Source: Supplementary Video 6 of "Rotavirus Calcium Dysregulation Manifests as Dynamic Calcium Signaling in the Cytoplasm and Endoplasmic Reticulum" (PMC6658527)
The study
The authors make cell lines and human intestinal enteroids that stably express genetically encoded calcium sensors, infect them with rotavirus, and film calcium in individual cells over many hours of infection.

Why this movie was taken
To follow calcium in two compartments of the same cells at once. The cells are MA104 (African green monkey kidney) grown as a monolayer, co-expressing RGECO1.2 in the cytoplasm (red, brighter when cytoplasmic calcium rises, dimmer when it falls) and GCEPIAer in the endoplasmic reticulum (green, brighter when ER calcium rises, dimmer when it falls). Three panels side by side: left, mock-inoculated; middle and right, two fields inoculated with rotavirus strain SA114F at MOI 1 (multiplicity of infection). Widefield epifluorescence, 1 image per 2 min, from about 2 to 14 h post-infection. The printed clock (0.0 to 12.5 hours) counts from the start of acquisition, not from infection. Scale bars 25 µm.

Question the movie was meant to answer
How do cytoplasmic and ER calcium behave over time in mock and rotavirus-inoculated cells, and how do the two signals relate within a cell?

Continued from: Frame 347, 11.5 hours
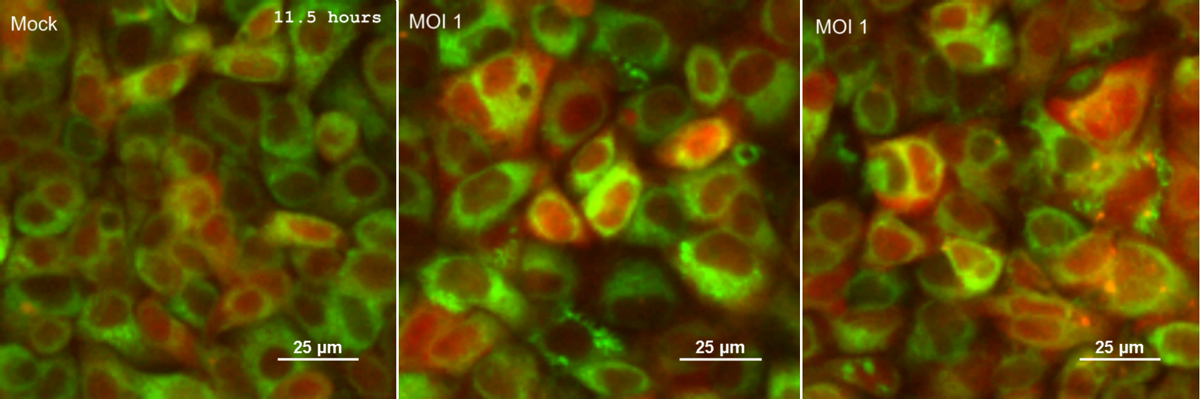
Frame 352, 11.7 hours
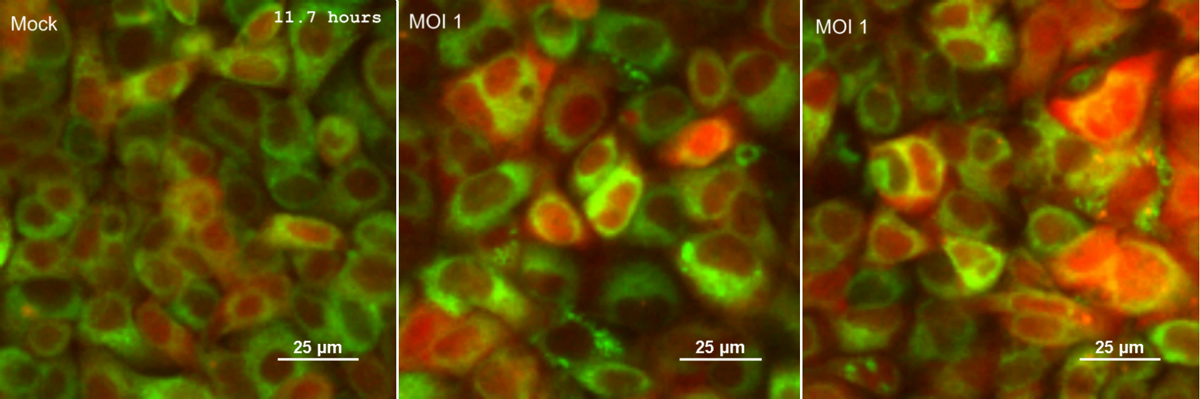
The second inoculated field raises calcium together again about a quarter of an hour after its last shared rise, with a smaller burst between them. At 11.6 hours the large lower cell's neighbour, the pair below and the ringed cell brighten together and recover by the next image, while the large lower cell hardly joins. A subset can therefore fire without recruiting the whole group.

The large upper cell refills by 11.6 hours, its perinuclear GCEPIAer strengthening as RGECO1.2 eases. That ER signal falls by about a third in the image before this one, ahead of a strong RGECO1.2 rise through nucleus and cytoplasm, making store release a likely first step there. The large lower cell, its neighbour, the right-edge cell and the ringed cell are up in this image too. The lower cell keeps most of its ER rim and the ringed cell's ER is little changed so far, so entry or a release not yet visible in the store fits them better. A relayed signal, perhaps ADP, may synchronise the rise.

In the first field, the RGECO1.2-rich elongated cell peaks twice minutes apart, close to the sampling limit, so true cycles may be faster. Mock cells stay quiet.

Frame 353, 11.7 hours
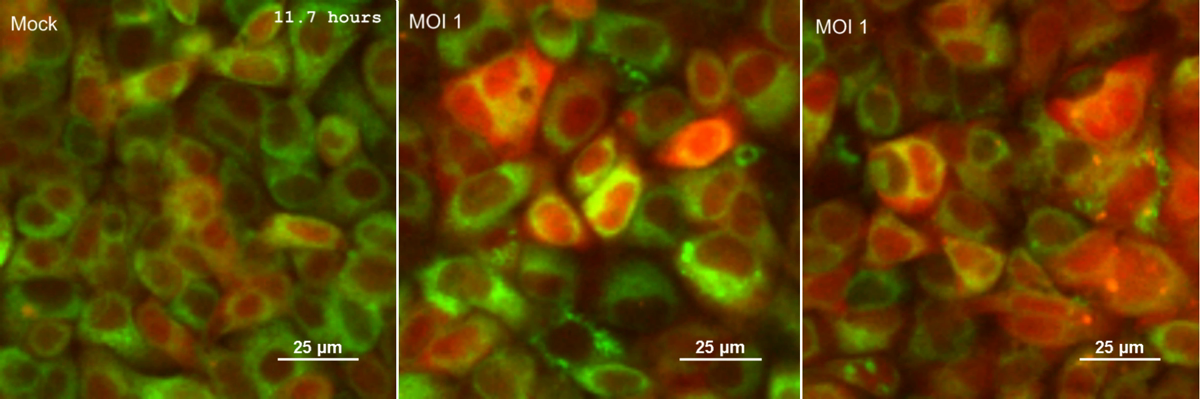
The whole second inoculated field empties its stores just after its cytoplasmic peak. GCEPIAer drops by about 30% across the field in this one image, by about 40% in the large lower cell, its neighbour and the small triangular cell, by a third in the large upper and ringed cells, and by a fifth in the left crescent cell. The lower cell still had most of its ER signal two minutes before, so this is fresh release rather than slow refilling. RGECO1.2 is falling in the large upper, large lower and right-edge cells but still sits above or near baseline.

The delay is informative. Calcium entry or a small release may start the cytoplasmic rise, with a larger store discharge following while plasma-membrane pumps are already clearing the cytoplasm; alternatively, a higher cytoplasmic peak fell between images. The loss is unequal between cells and absent from the mock field, so a focus or exposure shift cannot account for most of it.

In the first field, the large upper cell gains RGECO1.2 by about a third as its GCEPIAer falls somewhat, consistent with release, while a lower-corner pair clears its rise and shows its ER again. Mock cells stay quiet.

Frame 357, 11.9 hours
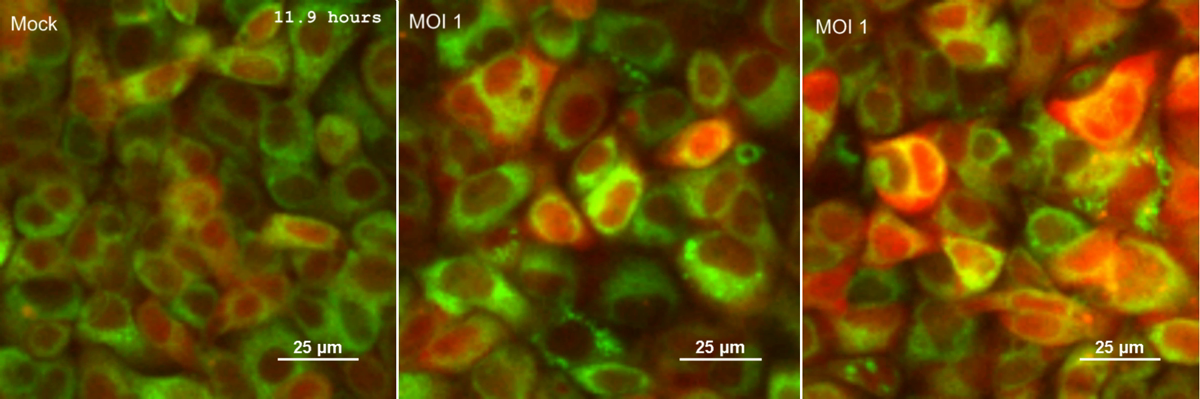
Cells in the second inoculated field refill their stores within about two minutes, then raise cytoplasmic calcium again by 11.9 hours. GCEPIAer returns to its earlier level in the triangular, large lower, ringed and crescent cells in the first image after the drop, so the release was reversible and SERCA still works this late. The gains match each cell's loss, as real refilling would.

The pair below the large lower cell brightens first, followed within two minutes by about 80% of the field, including the crescent, large upper, large lower and right-edge cells. The triangular and ringed cells join too, with RGECO1.2 up by about 30% and 20%, so cells that emptied minutes ago are not refractory. The crescent cell keeps a strong ER rim as RGECO1.2 fills its nucleus and cytoplasm, and most other responders also lose little GCEPIAer. Calcium entry therefore fits best, plausibly store-operated entry primed by the recent emptying, with at most a partial release. A relayed signal, perhaps ADP, could explain the sequence.

In the first field, the large upper cell clears calcium and its ER partly recovers, while a lower-corner cell spikes briefly. Mock cells stay quiet.

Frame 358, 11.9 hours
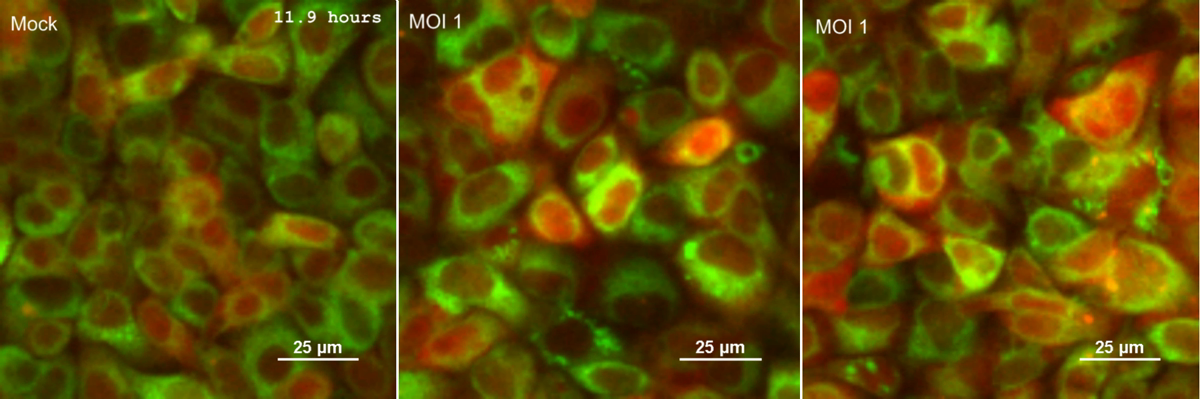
The second inoculated field is already clearing its latest calcium rise, within about one imaging step. RGECO1.2 falls in the crescent, large lower, right-edge and large upper cells, each to about its level before the rise. The large upper cell still looks bright, but only because its resting RGECO1.2 is high by now; it clears as fast as the others this time.

GCEPIAer barely changes while RGECO1.2 drops. The crescent cell kept its ER rim through the peak, and the rims of the lower cells now stand out mainly because cytoplasmic signal has fallen. This fits a rise fed largely by plasma-membrane entry, perhaps with a small release, and ended by plasma-membrane pumps and SERCA. A brief store dip between images remains possible.

The ringed cell holds a full ER rim throughout, although its own small RGECO1.2 rise came and went with the group, so it too seems to have taken in calcium without store loss. Its stable rim also argues against a focus shift.

The first field changes little in this step. Mock cells stay quiet.

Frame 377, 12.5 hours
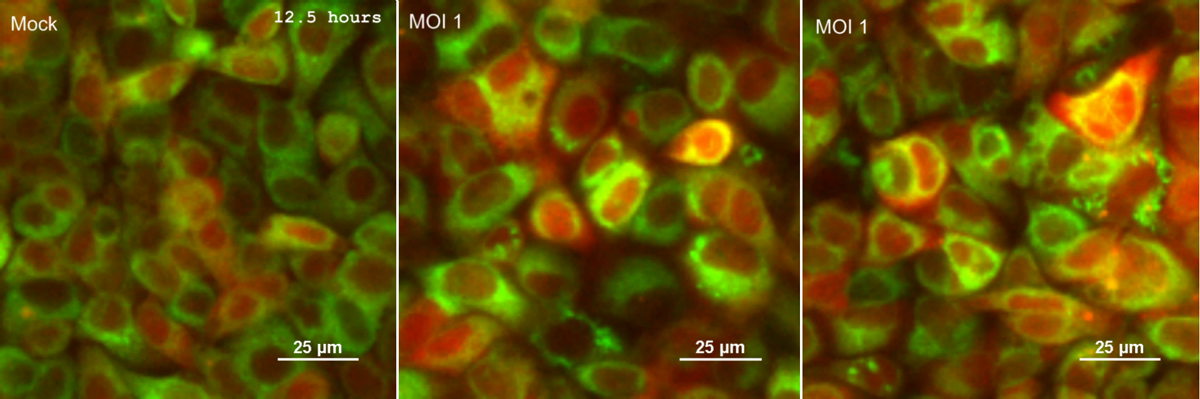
The inoculated cells are still cycling calcium at about 14.5 h post-infection. In the first field, GCEPIAer falls by about a fifth across the field at 11.9 hours, by 30–45% in the upper group, compact pair and RGECO1.2-rich elongated cell, and returns within minutes. The elongated cell ends with a strong rim, so it still refills.

In the second field, the large upper cell peaks at 12.0 and 12.2 hours, each time with weaker perinuclear GCEPIAer. The large lower cell, its neighbour, the pair below, and the triangular and ringed cells peak together at 12.4. The lower cell's ER signal is kept under that rise, suggesting entry rather than emptying. The upper cell ends with both sensors high, so a filled store and high cytoplasmic calcium can coexist.

Between spikes, RGECO1.2 has crept up in both inoculated fields since about 6–8 hours, by roughly a third in the first and a fifth in the second, while mock stays level. Resting cytoplasmic calcium has probably risen, though more sensor or cell crowding could contribute.

Mock cells show no comparable cycling; one compact cell gains GCEPIAer, perhaps by rounding up. Overall, inoculated cells show repeated, mostly reversible release and entry, consistent with NSP4-driven signalling, which this movie does not test directly.

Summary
MA104 cells keep cytoplasmic calcium low by SERCA pumping into the ER and plasma-membrane export; release channels and store-operated entry work the other way. In other work, rotavirus NSP4 leaks ER calcium and upsets this balance.

Stores looked filled in all fields at clock 0.0 (about 2 h post-infection). In the second inoculated field, an edge cell lost its GCEPIAer in steps, never refilled and collapsed at 6.4 hours, and a large neighbour lost spread-out ER signal lastingly. Isolated rises came first. The first field then emptied its stores almost as a whole at 3.8 hours, refilling within minutes. The second field followed with a left-side group at 5.3–5.4 hours and its right half at 6.4. Its rises grew from one or two an hour per cell (5–8 hours) to about four (9–12). The first field fired most between 6 and 10 hours. Most dips reversed, so SERCA still worked at about 14.5 h post-infection. Mock cells showed only rare small blips.

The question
The movie answers much of it. Mock GCEPIAer stays nearly steady and mock RGECO1.2 only fades early, by photobleaching. Inoculated cells show repeated cytoplasmic rises and brief store dips.

Within a cell, the signals often oppose each other, and the store frequently bottoms out one image after the cytoplasmic peak (6.4, 11.7 hours). The link is not fixed: ER signal persists through other rises (11.9, 12.4), suggesting entry, and falls at times with little cytoplasmic rise (7.0, 7.5).

Baselines shift too. Between spikes, RGECO1.2 climbs by roughly a third and a fifth in the two inoculated fields after about 6–8 hours. GCEPIAer sinks in both, lowest near 7 hours in the first and 10 in the second, then recovers. Expression, crowding and unmarked infection limit how far these mean calcium itself.

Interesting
1. Neighbouring cells fire as whole fields, subsets or alone (3.8, 11.6, 11.9 hours). In other work, infected cells release ADP that acts on neighbours' P2Y1 receptors (PMC7891116), and these waves need IP3 receptors whereas signals inside infected cells do not (PMC10790754). Grouping is clear; the messenger here is a guess. Test with apyrase, P2Y1 block, faster imaging and an infection reporter.

2. The edge cell's ER sensor brightens suddenly as the cell loses its outline at 6.4 hours, one image after its neighbours rise. Rupture would expose the sensor to external calcium. I am fairly sure of the collapse, not of the cause or of any signal it released. Test with a death dye and images every few seconds.

3. GCEPIAer gathers into clumps and then rings in the second field's large cell (4.2–7.3 hours) after its spread-out ER signal fell. The study's separate ER recording shows the same sequence, described there as viroplasm-associated membranes, so this cell is probably infected. Confidence is moderate; some specks in the first field were present at 0.0 and may differ. Test with viroplasm and NSP4 staining of the same cells.

